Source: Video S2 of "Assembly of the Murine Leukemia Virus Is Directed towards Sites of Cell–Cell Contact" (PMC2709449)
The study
The authors use spinning disc confocal imaging in 3D over time to follow single particles of murine leukemia virus (MLV), a model retrovirus, in virus-producing cells with and without contact with uninfected cells.

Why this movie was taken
It films one contact between a HEK293 cell producing MLV and an uninfected rat XC target cell. Red is Gag-YFP, which labels viral particles. Green is CFP, on two proteins: dynamin2-CFP in the producer, used as a marker of cell-cell contacts, and the MLV receptor mCAT1-CFP in the target. Diffuse green and red signal marks the producer (apparently the lower cell). Left panel: red only; right panel: red and green merged (the caption describes the two as consecutive sequences, but the frames show them side by side). One merged z-stack every 60 s for 1 h 35 min; clock at top. No scale bar is visible. The movie ends on an overlay of all frames, not a time point, so its clock is unreadable; the white marks there are probably particle tracks.

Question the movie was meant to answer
Where do Gag-YFP spots first appear, and how do their brightness and position change over time?

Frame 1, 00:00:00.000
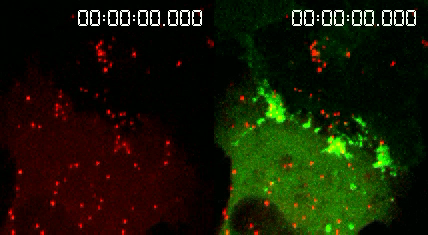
Retroviral Gag is made in the cytosol. Thousands of copies then gather on a membrane and bud as a particle, so in the producer the diffuse Gag-YFP is the unassembled pool and each spot is one or more particles or assembly sites. In other work, MLV Env on the producer binds mCAT1 on the target, which helps hold the two cells together and favours cell-to-cell spread. The open question is how particles come to be at the contact. A spot that brightens gradually in place would suggest Gag assembling there, whereas one that arrives already bright would suggest transport from elsewhere.

The contact is already established at time zero. CFP is concentrated in three dense patches along the producer's border with the target, joined by smaller ones. Dynamin2 and mCAT1 share this label, so the patches mark the interface without showing which cell's protein dominates. Gag spots already overlap these patches, and others are scattered over the producer. A cluster lies over the target, well beyond the border, and probably consists of particles transferred earlier. Because the z-stack is merged, spots on a cell's surface cannot be told from spots inside it, and a single frame cannot show where any of them formed.

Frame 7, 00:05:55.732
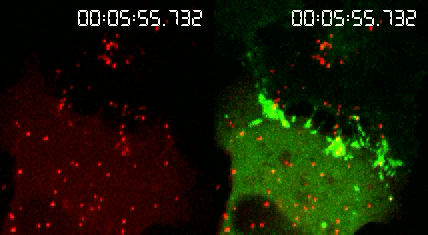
The two cells stay joined at the dense CFP patches while the membrane between them appears to pull apart. From about three minutes, dark gaps open on the target side of the border and enlarge. CFP-positive strands now span them, and the patch furthest along the contact has spread into branching strands. This suggests strong adhesion at the patches, perhaps through Env-mCAT1 binding, with the strands as stretched membrane or filopodial bridges; large vacuoles in the target could also look like such gaps.

Gag is already crossing. From the branching patch, two spots move into the target in single file at the same pace, keeping their spacing, as particles bound to one stretch of membrane would. At the opposite end patch, Gag spots that overlapped the CFP give way to spots along its target-facing edge and just beyond, though one-minute sampling does not secure their identities. The cluster over the target rearranges yet stays together.

The first clear brightening in place occurs away from the target. Near the producer's free flank, a faint Gag spot grows more than twofold without moving, as expected of assembly. At the contact no spot yet shows this, so the question there remains open.

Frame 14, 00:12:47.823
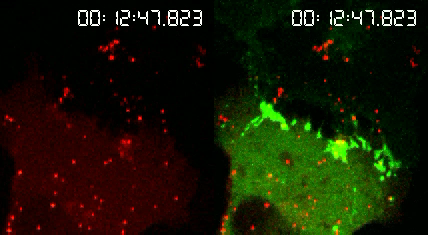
The producer and target are peeling further apart between their strongest attachments. The CFP-positive strands that spanned the gaps thin and are mostly reduced to short stubs on the producer's edge by about ten minutes, while the dark gaps join into a wider band. Strands under tension have probably detached or retracted. The three large patches hold, so adhesion now rests on fewer sites.

One bridge shortens but leaves a spot carrying both CFP and Gag on the target side. It may be a particle still bound to mCAT1, or a membrane remnant. At the end patch, Gag spots now lie clear of the CFP, farther over the target, and the pair from the branching patch keeps moving into the target, which strengthens the case for transfer. A loose group of spots appears deeper over the target within the last minute or so, far too quickly for Gag to assemble there; these are probably loose or fast-moving particles.

The stationary spot near the producer's free flank brightens until about ten or eleven minutes and then levels off, a time course that suits one assembly site filling up. Gag also looks brighter along the central patch's target-facing edge in the latest frame; this could be assembly or clustering of existing particles, and must persist to count.

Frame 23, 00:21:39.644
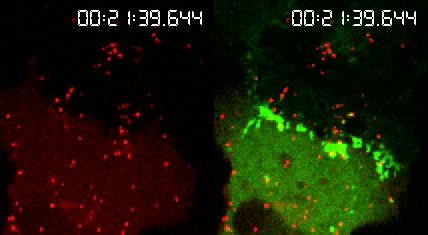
Gag now shows its first gradual brightening at the contact itself. On the end patch's target-facing edge, a faint spot appears at about 19 minutes over CFP that carried none before. It brightens in each frame and steps just off the CFP at about 21 minutes. Growth over minutes that starts on the adhesion patch fits Gag accumulating there better than a finished particle arriving.

The central patch is a busy crossing point. Gag spots line up from its target-facing edge into the target from about 15 minutes, and a faint CFP-positive strand runs along part of this line. Particles are probably moving along a membrane bridge or over the target surface, perhaps bound to mCAT1. The Gag brightening seen at this patch's edge did not persist as one growing spot; it gave way to several separate ones, which does not establish assembly there.

The peeling has not continued: much of the wide dark band fills with dim signal, leaving smaller, rounded holes beside the central patch. The target may have spread back toward the producer, although vacuoles remain possible. The branching CFP strands are becoming more compact. The distant cluster keeps rearranging without dispersing.

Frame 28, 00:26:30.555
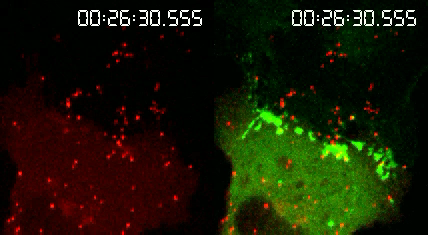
The system keeps its adhesions steady while viral particles form and move: all three CFP patches hold, and the gaps show little further change. The spot that emerged at the end patch keeps brightening as it moves into the target, then levels off by about 24 minutes. Its rise took about five minutes, in keeping with live imaging of another retrovirus, HIV-1, in which most Gag accumulates at a site over several minutes (PMC2766258). Beside the branching patch, a second candidate appears: a faint spot at the CFP's target-facing edge roughly doubles in brightness in the last two minutes with little movement.

At the central patch, Gag spots occupy the target-facing edge in every frame from about 22 minutes, and others still lead into the target. They are too crowded to follow singly, so this edge could be gaining particles by assembly or collecting ones made elsewhere.

A new group over the target, opposite the branching patch, is different. It appears already bright within the last minute, far too fast for gradual Gag build-up there, so it is probably made of existing particles passing through.

The spot carrying CFP and Gag barely moves, consistent with tethering to the target. The distant cluster loosens without dispersing.

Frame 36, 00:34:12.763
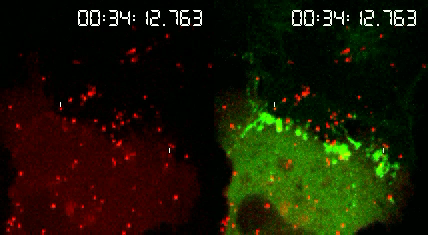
The end patch is now launching one Gag spot after another, the pattern expected if particles assemble there. First, a spot just beyond its CFP edge rises about threefold between roughly 27 and 31 minutes while staying almost in place, and only then drifts into the target. This is a strong case for assembly, because growth comes before movement. White ticks, probably the authors' pointers, mark a second site nearby from about 29 minutes. There is no distinct Gag spot under the tick at first; a faint one emerges on the CFP edge by about 33 minutes, and in the latest frame it is brighter and has just stepped clear of the edge. A second tick appears near the branching patch at about 32 minutes, close to the spot that was already brightening there, so which spot it marks is uncertain.

Particles ahead of the end patch gather more tightly and shift deeper over the target, consistent with target-driven movement. Beside the central patch, a CFP-positive strand lengthens into the target after about 30 minutes, probably a renewed membrane bridge, while Gag spots persist nearby.

The group that suddenly appeared opposite the branching patch dispersed within a minute, so it was probably fast-moving particles passing through rather than a lasting group.

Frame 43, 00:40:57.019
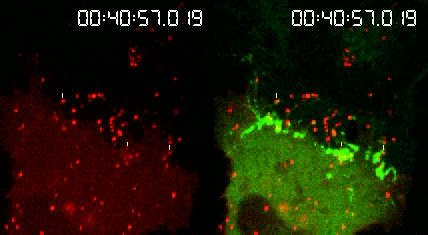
The marked end-patch candidate behaves like a particle that assembles at the contact and then crosses. From about 36 to 38 minutes it touches the spot that formed just before it, so its brightness cannot be read alone. When the two part at about 39 minutes it is still brighter than at 35, so most of the gain is its own. It moves into the target quickly, then slows and drifts sideways along the border. Assembly, budding and transfer along target membrane, perhaps held by mCAT1, would give this sequence.

Two unmarked sites at the same patch repeat its beginning. One Gag spot brightens on the CFP edge until about 35 minutes, leaves it, and doubles again while moving targetward. Another begins to glow in place on the CFP from about 39 minutes.

At the branching patch, a faint spot below the marker becomes distinct by about 37 minutes and stays near the CFP, a dimmer candidate. A third marker appears at the central patch by 39 minutes, with no clearly separate spot beneath it yet.

Elsewhere, particles ahead of the end patch spread into a short row, perhaps along a target membrane fold or filopodium. Gag spots at the central patch's edge have shifted targetward, while the three main CFP adhesions persist.

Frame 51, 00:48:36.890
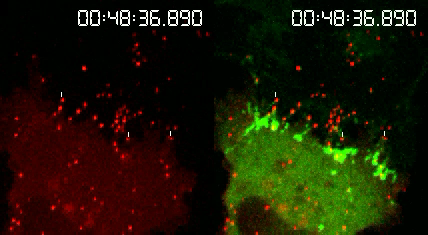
The contact is repeating one sequence, Gag growth at the edge and then crossing, at two patches. At the central patch, the Gag spot under the marker becomes distinct by about 44 minutes and more than doubles in brightness by 47 while staying close to the CFP edge, then moves clear of it. Steady growth before departure fits assembly followed by release. At the end patch, the spot that began on the CFP brightens there until about 42 minutes, then leaves and lines up behind the first marked particle, which barely moves, as if tethered. CFP briefly extends along this line, so both probably use one membrane route. The marked particle at the branching patch also leaves its CFP, drifting slowly targetward.

The producer supplies a contrasting case. An already bright Gag spot separates from the long-lived one near its free flank and travels along the producer's edge to the underside of the branching patch, arriving by about 48 minutes. Finished particles or assembly sites can therefore reach a patch from elsewhere, but this one does not cross.

Farther along, the row over the target breaks up by about 45 minutes. One bright spot travels deeper, leaving fainter ones behind, which looks like target-driven transport. The distant cluster loosens, while the main CFP adhesions hold.

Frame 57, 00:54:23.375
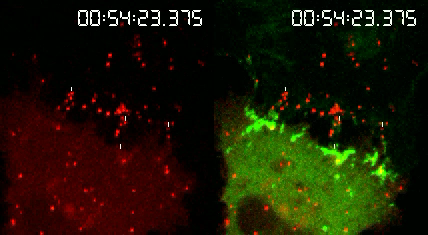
The target appears to be drawing particles away from the contact along membrane bridges. At the central patch, the marked Gag spot lingers for about a minute, then moves steadily targetward along a CFP-positive strand spanning reopened dark gaps. A second spot leaves the CFP edge and trails it, more haltingly. Ahead of them, the loose cluster shifts targetward and packs into a clump, probably where the bridge meets the target cell body. Actin-driven flow in the target could cause this, but retraction of the target could also carry everything together.

The other two marked particles advance more slowly. Followers gather behind the end-patch particle, and a spot-bearing CFP strand forms behind the one at the branching patch, suggesting reused routes.

Deep over the target, the bright travelling spot separates into two after about 51 minutes, so it was probably more than one particle.

A new marker appears at the central patch's edge in the latest frame with no distinct Gag spot beneath it, giving a clean baseline for another assembly test.

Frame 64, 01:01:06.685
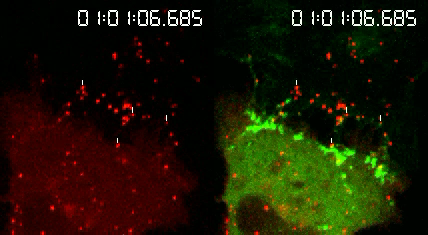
Gag gives another clear sign of assembling at the contact. The newest marker, at the central patch's target-facing edge, had no distinct spot beneath it; a faint Gag signal on the CFP edge emerges at about 56 minutes and rises more than threefold to a distinct spot by 61, with only a slight targetward shift. Minutes of near-stationary brightening fit Gag copies accumulating there rather than a finished particle arriving, though a particle moving up through the merged z-stack remains possible. It is still dimmer than many crossed particles, so the rise may not be complete.

The earlier central particle reaches the clump where the bridge meets the target and slows; its follower closes up behind it, so the span nearest the producer empties. That favours flow along the bridge over the target simply retracting with everything attached.

At the end patch, a CFP-positive strand with Gag spots extends toward the marked particle from about 58 minutes, then breaks into beads, probably another membrane bridge. The marked particles there and near the branching patch keep creeping targetward.

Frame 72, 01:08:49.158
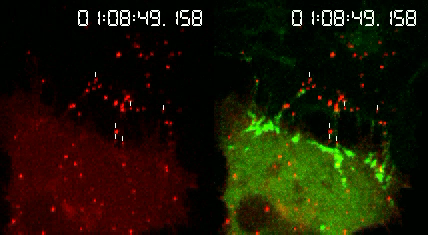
Gag at the central patch now completes the expected sequence: assembly at the contact, then crossing. The spot that emerged there brightens further and levels off by about 65 minutes, similar to many crossed particles. By 64 minutes it sits just clear of the CFP edge, stays almost still until about 68, then steps farther into the target. Growth before movement fits Gag accumulation followed by release. The pause suggests that it remains tethered for a few minutes before being drawn away, probably by the target. It travels beside the CFP-positive bridge rather than clearly on it, perhaps on a dimmer membrane strand.

The same edge may be starting again. New markers appear there at about 65 and 66 minutes without distinct spots; faint Gag lies beneath them in the latest frame, too early yet to count as assembly.

The earlier central particle and its follower have merged into the clump at the bridge's far end, barely advancing, while the dark gaps beside the bridge widen as the target margin begins to draw back. The end-patch particle creeps on but loses about 40% of its Gag signal from about 64 minutes. It may be leaving the imaged depth or being taken up. Spots beside the branching patch advance targetward near lengthening CFP strands.

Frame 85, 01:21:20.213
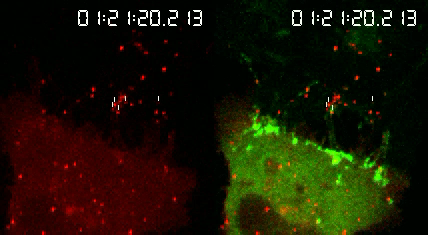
Gag at the central patch has now run through the sequence twice more, supporting repeated assembly at one small part of the contact. The faint signals under the two newer markers become distinct spots by about 71 to 73 minutes and move clear of the CFP edge; the right one keeps brightening until about 77. Their course is halting. The left spot closes on its predecessor at about 71 minutes, so their identities are less certain there, then waits for several minutes. The right one slips slightly back toward the producer at about 75 before advancing. Both then move targetward along the CFP-positive bridge, the left one fastest between about 77 and 79 minutes, and all three slow at the clump where the bridge meets the target. Pausing, slipping and advancing separately along one bridge suggest intermittent engagement with a target-driven flow, perhaps actin-based, rather than retraction alone, although the dark gaps keep growing as the target margin recedes.

The bridge is now emptied of distinct Gag spots on its producer side, with no obvious successor at the edge. The marked end-patch signal fades out by about 73 minutes and its marker disappears. Nearby spots stay bright, so bleaching is unlikely; loss from the imaged depth or uptake is more likely.

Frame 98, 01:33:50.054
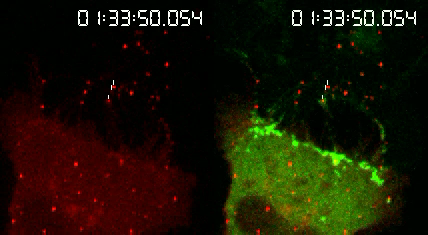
The target's near margin now seems to be pulling back, stretching the remaining connections. The dark gaps beside the central bridge merge into one large, rounded space from about 85 to 90 minutes. Particles bordering it shift targetward together, while those deeper in the target move less. Retraction therefore probably contributes to this late movement; flow remains the better explanation for the earlier particles moving separately along the bridge.

The bridge thins but still reaches the central patch as a faint strand. The last marked particle stays at its CFP-positive target end, while the other two remaining marked particles lead it. A curved strand now joins the branching patch to the target, and fine strands fan out from the end patch, like stretched membrane or retraction fibres. Faint Gag signal along the bridge and curved strand suggests they may include producer membrane.

The clump loosens and thins, and the earlier central and branching-patch markers disappear, so those particles' fates are unclear. No new Gag spot becomes distinct at the central edge, so assembly there appears to have paused, although its CFP adhesion persists.

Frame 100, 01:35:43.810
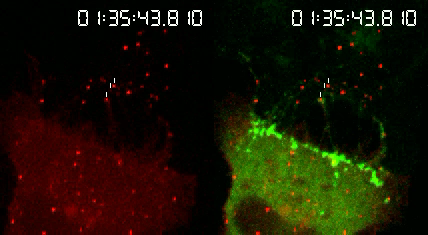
The contact ends still bridged. The central strand remains thin but slightly brighter than a few minutes ago, and can be followed almost all the way from the central patch to the last marked particle. It carries faint Gag as well as CFP. CFP-positive structures of the target alone, equally bright, carry no such Gag, so this is unlikely to be fluorophore bleed-through; the strand probably includes producer membrane or cytoplasm, or particles too dim to resolve. The marked particles shift only slightly, too briefly to tell whether the retraction has slowed. No distinct Gag spot emerges at the central edge, and assembly there still appears paused.

Inside or on the producer, what looked like one bright Gag spot separates into two. Because two spots had come together there a few minutes earlier, this is probably two bodies parting rather than one dividing. One stays, while the other moves up to the margin of the small CFP patch between the end and central patches. Already assembled particles, or Gag on vesicles, can therefore approach the border, so arrival from elsewhere cannot be excluded for every spot at the contact. The marked central particles still fit the other route best: gradual brightening at the edge over minutes, then movement into the target.

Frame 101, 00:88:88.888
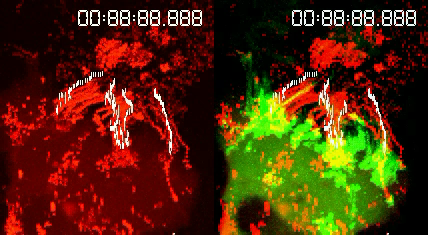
Taken together, the contact works as a one-way exit for Gag particles, from a few adhesion sites into the target. This frame overlays the whole movie, so direction and timing come from the earlier frames. The marked paths begin at or just beyond the three CFP-rich patches and run targetward; several from the central patch nearly coincide, as expected if particles reuse one bridge. Beside the end patch, unmarked Gag spots leave parallel, curved streaks, so neighbours moved together, probably on target membrane under actin-driven flow or retraction. Some of those unmarked spots also brightened at the patch before leaving, so the marked paths are only a sample.

Gag farther over the target and across most of the producer leaves broad clumps instead, suggesting local wandering. One narrow Gag streak, however, reaches the branching patch from the producer side. It includes the path of the bright spot that travelled along the producer's edge by about 48 minutes and then stayed, so particles can arrive from elsewhere, but that one was not seen to cross.

Overlap of Gag and CFP at the patches need not have been simultaneous. The case for assembly at the contact still rests on gradual brightening before departure, strongest at the central and end patches.

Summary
The producer makes MLV Gag, which assembles into particles, while the target stays attached to it at three CFP-rich patches throughout. Env-mCAT1 binding probably contributes to this adhesion, although the shared CFP label cannot show which cell's protein forms each patch. Gag particles already lay over the target at time zero, and more left the branching patch within minutes.

From about 3 minutes, gaps opened between the patches, leaving CFP-positive strands as bridges. At the end patch, Gag spots emerged one after another from about 19, 27, 33 and 39 minutes, brightened over several minutes and moved into the target. The central patch then repeated this: marked spots became distinct at about 44, 61 and 71 to 73 minutes (two), and each later moved along or beside a bridge toward a clump at the target margin. Separate, halting departures suggest target-driven flow, perhaps actin-based. The target margin receded slowly from the second hour onward and probably contributed, most clearly after about 85 minutes, when the bridge thinned and no new spot became distinct at the central edge. The contact was still bridged at 95 minutes.

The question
The movie answers this largely. The followed Gag spots first become distinct at, or just beyond, the target-facing edge of CFP patches, brighten about three- to eightfold over roughly four to eight minutes, then level off and move into the target. The clearest cases are an unmarked end-patch spot (27–31 minutes), which grew almost in place, and the central spot from 56 to 65 minutes. The marked end-patch spot (29–41 minutes), the central spot from 41 to 48 minutes and the later central pair support them. This pace resembles HIV-1 Gag assembly (PMC2766258).

This favours assembly at the contact, but not only there. A spot near the producer's free flank also grew in place from time zero, yet stayed for more than half an hour, so departure, more than growth, distinguishes the contact. In the authors' wider-field movie of this same contact, about four in five of the marked assembly starts lie along it. One already bright spot did travel along the producer's edge to the branching patch, without crossing. With a merged stack and one-minute sampling, arrival from elsewhere remains possible for some spots.

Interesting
1. The central and end patches each launched several particles from one small edge, then apparently paused. For HIV-1, repeated budding from one site was rare (PMC2766258), so neighbouring sites within a patch may be used in turn. Diffuse Gag in the producer rose by about 40% while its CFP stayed nearly level, so shortage of Gag is an unlikely cause of the pause; loss of tight adhesion is a better guess. The wider-field movie marks no start after about 73 minutes, although it runs much longer. Test: faster 3D imaging with Env, mCAT1 and a membrane marker in separate colours, and Env or receptor mutants.

2. Particles paused near the edge before moving off, as at 64–68 minutes, and one slipped back slightly at about 75. They may stay tethered until budding finishes or target flow engages them. In other work MLV moves along filopodia with actin retrograde flow (PMC2518865), and in the authors' movie of a target expressing an actin marker, Gag paths run along actin-rich target processes. The pause is fairly certain, its cause is not. Test: image an ESCRT scission marker with Gag, and inhibit actin or myosin in the target alone.

3. Late bridges carried faint Gag as well as CFP, so they may include producer membrane or cytoplasm. Target CFP of equal brightness carried no Gag, which argues against bleed-through, but dim unresolved particles could explain it. Confidence is moderate. Test: differently coloured membrane markers in each cell and correlative electron microscopy.

